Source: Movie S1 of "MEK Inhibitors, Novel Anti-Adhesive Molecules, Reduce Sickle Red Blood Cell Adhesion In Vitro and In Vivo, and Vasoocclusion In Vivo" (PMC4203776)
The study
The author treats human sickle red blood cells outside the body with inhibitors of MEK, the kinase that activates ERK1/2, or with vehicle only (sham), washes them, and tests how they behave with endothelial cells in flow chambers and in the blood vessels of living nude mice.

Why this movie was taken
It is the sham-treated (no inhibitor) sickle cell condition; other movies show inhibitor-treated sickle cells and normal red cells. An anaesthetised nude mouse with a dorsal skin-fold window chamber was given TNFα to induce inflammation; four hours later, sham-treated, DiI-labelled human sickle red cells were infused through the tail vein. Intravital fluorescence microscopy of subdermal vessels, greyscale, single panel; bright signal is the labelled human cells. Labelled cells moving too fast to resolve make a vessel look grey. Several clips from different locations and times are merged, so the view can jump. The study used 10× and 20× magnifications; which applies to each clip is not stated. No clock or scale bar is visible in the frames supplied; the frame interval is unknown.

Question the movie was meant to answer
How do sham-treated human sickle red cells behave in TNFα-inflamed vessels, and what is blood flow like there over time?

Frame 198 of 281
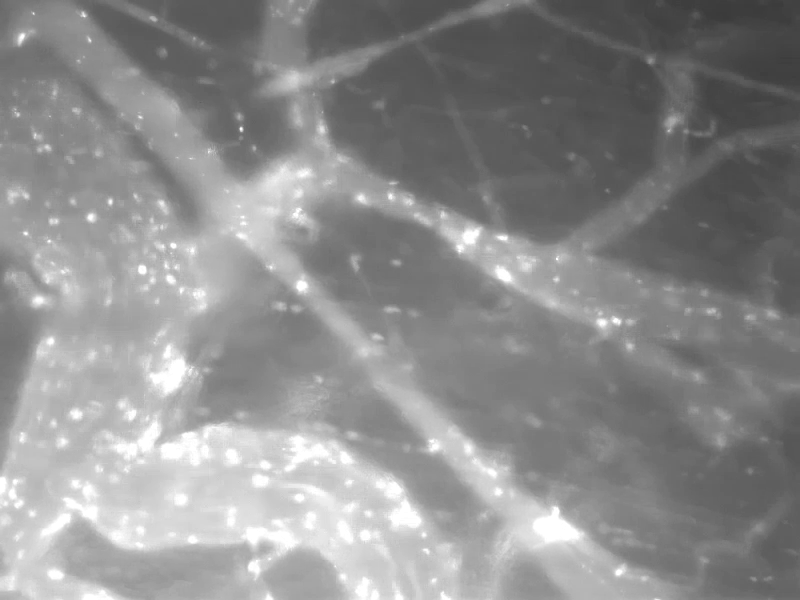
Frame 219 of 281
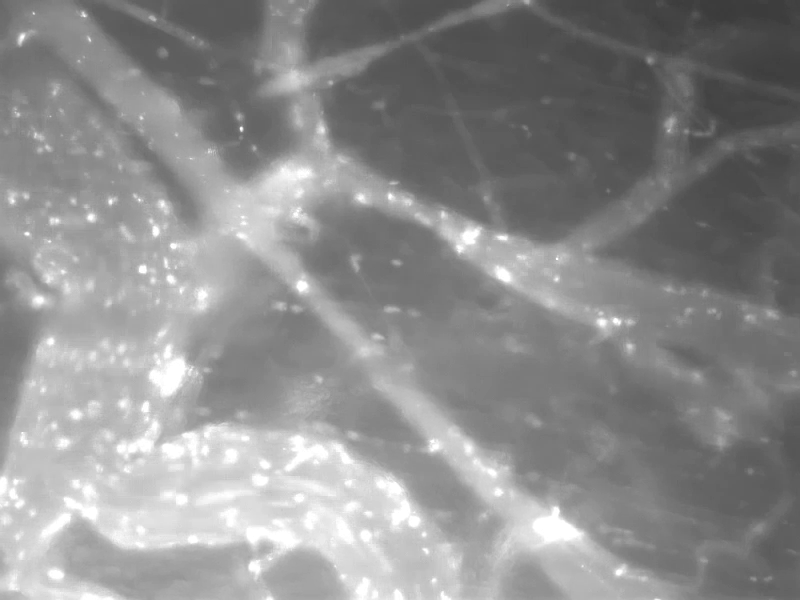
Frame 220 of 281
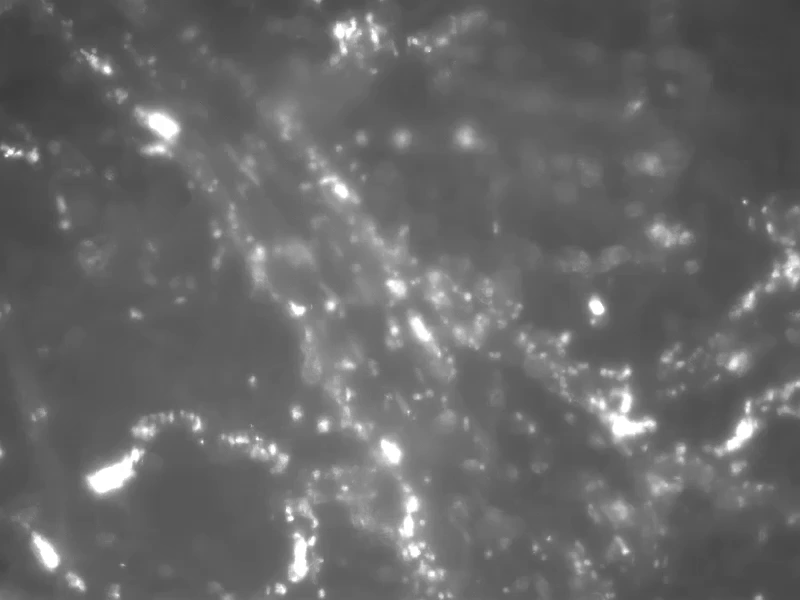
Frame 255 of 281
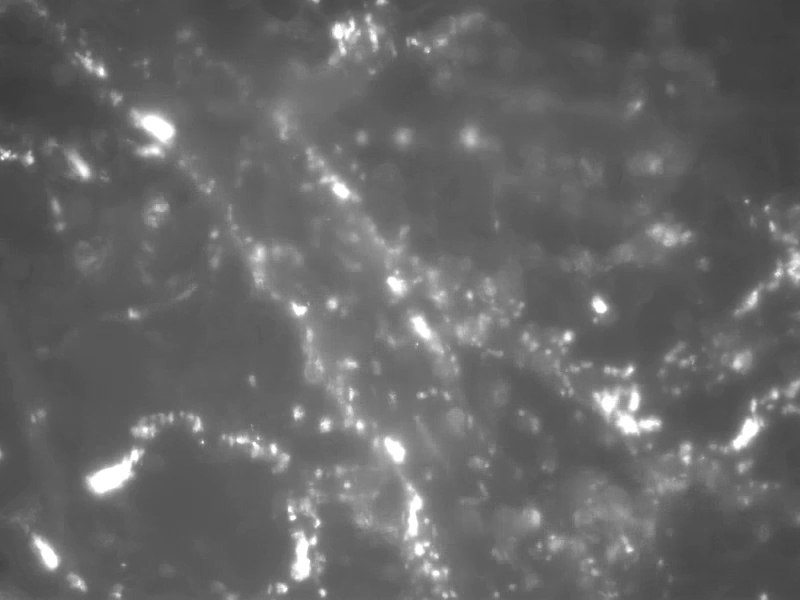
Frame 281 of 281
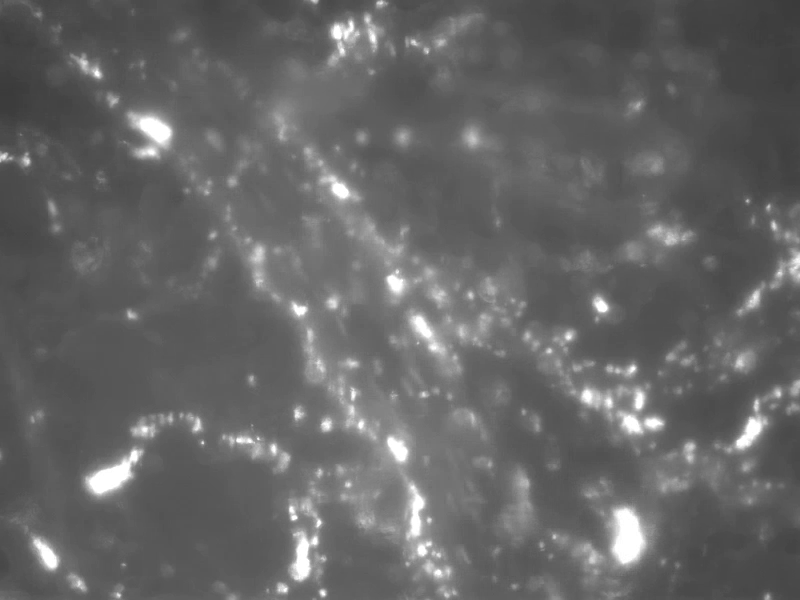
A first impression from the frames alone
A large bright aggregate appears and creeps away as one body. Diffuse patches vary in this region, and a brief compact bright body is seen near there at frame 241. From about 265 a large dense body appears, brightens, and moves slowly round what looks like a bend while fewer cells remain resolved around it. It could be a clump assembling in slow flow, a dislodged plug in transit, or an existing mass rising into focus. A travelling aggregate might obstruct a vessel other than the one where it formed. It is much larger than the passing cells, so leukocytes or platelets might also be part of it.

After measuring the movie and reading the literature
Bright cell mass travels a curved deep path
In one clip of inflamed mouse skin given human sickle cells, one bright mass about as big as the plugs stuck in nearby vessels comes into focus and moves along a curved path that a smaller mass had used before it, but what holds it together and where it came from or went are not seen.

What cannot be tested comes first: there is no z-stack, no lumen, leukocyte or platelet label, no unsaturated signal and no film after frame 281. Composition, cohesion, origin and fate of the mass are therefore open. Everything below is one large body in one clip.

The body is real and it travels. Between frames 266 and 280 it moves smoothly through about 80 px along an arc, while local tissue creeps at most about 8 px over the whole clip, apart from one plug whose outline changes. Its bright area, about 1500 px at the end, is similar to or above the 960-1220 px of three lodged plugs in the field. It moves more slowly than the streaks in the adjacent venule, by eye.

It probably did not form at 257-265. A diffuse patch enters at the right edge near 236, crosses leftwards and sharpens where the body emerges. That continuity rests on a hand-guided track; automatic back-tracking failed before about 250. The compact body at 241 is a different, smaller one. Early in the clip it ran within 0.5-5 px of a 30 px stretch that the large body takes at the end, then continued round a bend. Two of two bodies on one curved stretch suggest a conduit, most simply a tortuous vessel. Dark rounded outlines over the emerging mass suggest it lies under other tissue.

Some measurements go against simple transit. Integrated signal rises about threefold in a small aperture and unevenly in a large one, and late pixels are clipped, so growth cannot be excluded. The fitted shape is unsteady until about 271. A loose packet of cells in slow flow would look much the same as a clump.

None of the 2 other movies shows an equal, but the inhibitor movie has a smaller slow body and the normal-cell movie has large bright streaks. No treatment effect follows.

The paper reports adhesion, plugs and intermittent occlusion, not moving masses. Its Fig 3A panel 4 is the same field at 1 h 14 min. An arrowed mass there sits near the end of the smaller body's track, at a place dim in the movie. The match is good only to about 13 px, and the still cannot be dated firmly against the clip, so it may be this body, another, or a lodged plug.

Mobile emboli are already a known kind of event (PMC4881933). What remains is one filmed passage and a caution that a still need not show where a mass is stuck.

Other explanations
1. Mass assembling in place: for, rising integrated signal; against, a moving patch precedes it and the rise goes with sharpening. About 12%.
2. Uncohesive dense packet of cells in slow flow: for, lobed diffuse stage; against, steady outline at 271-281. It is compatible with transit; if transit is right, about 40% that the mass is not truly cohesive.
3. Stationary mass refocusing, or tissue motion: contradicted by the lateral motion. Refocusing in addition to transit is likely.
4. Splice or codec artefact: no cut within 221-281. Under 2%.
5. Lymphatic content, dye debris or a dye-laden host phagocyte: about 8%, no test available.
6. Leukocytes or platelets within the mass: cannot be tested with one label.

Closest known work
Nearest opened: PMC4203776, the source paper: same field, plugs and stasis; a travelling mass is not described.
PMC4881933 (opened, passages): real-time detection of circulating red and white emboli in mouse vessels; mobile clots are the same kind of event, but photoacoustic, no sickle cells, no image of passage round a loop.
PMC5028878 (opened, passages): sickle cells detected in flow in mice; says further work is needed to tell single sickle cells from clusters.
PMC4338063, PMC12556193, PMC7459317 (abstracts only): chamber stasis in sickle mice; multicellular or heterocellular aggregates in sickle disease.
PMC5256145 could not be opened; recalled as a microemboli paper, unverified, a lead only.
What is left as new: one filmed passage of a plug-sized labelled mass in a human-sickle-cell window chamber.

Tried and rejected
Drift, splice and duplicate-frame explanations. Assembly against refocusing by integrated intensity at 45, 70 and 90 px: inconclusive through clipping and blur. Automatic tracks of the diffuse patch before about 250 and of the smaller body: failed, replaced by guided tracks. Blob area as a specific detector: rejected, because S3 gives larger hits (up to 2829 px) from streaks. Dating the Fig 3A still by creeping landmarks: too imprecise. Micrometre size and true speed: no frame interval, single scale bar drawn on the 10X panel. A check was a failed script, rerun as a check.

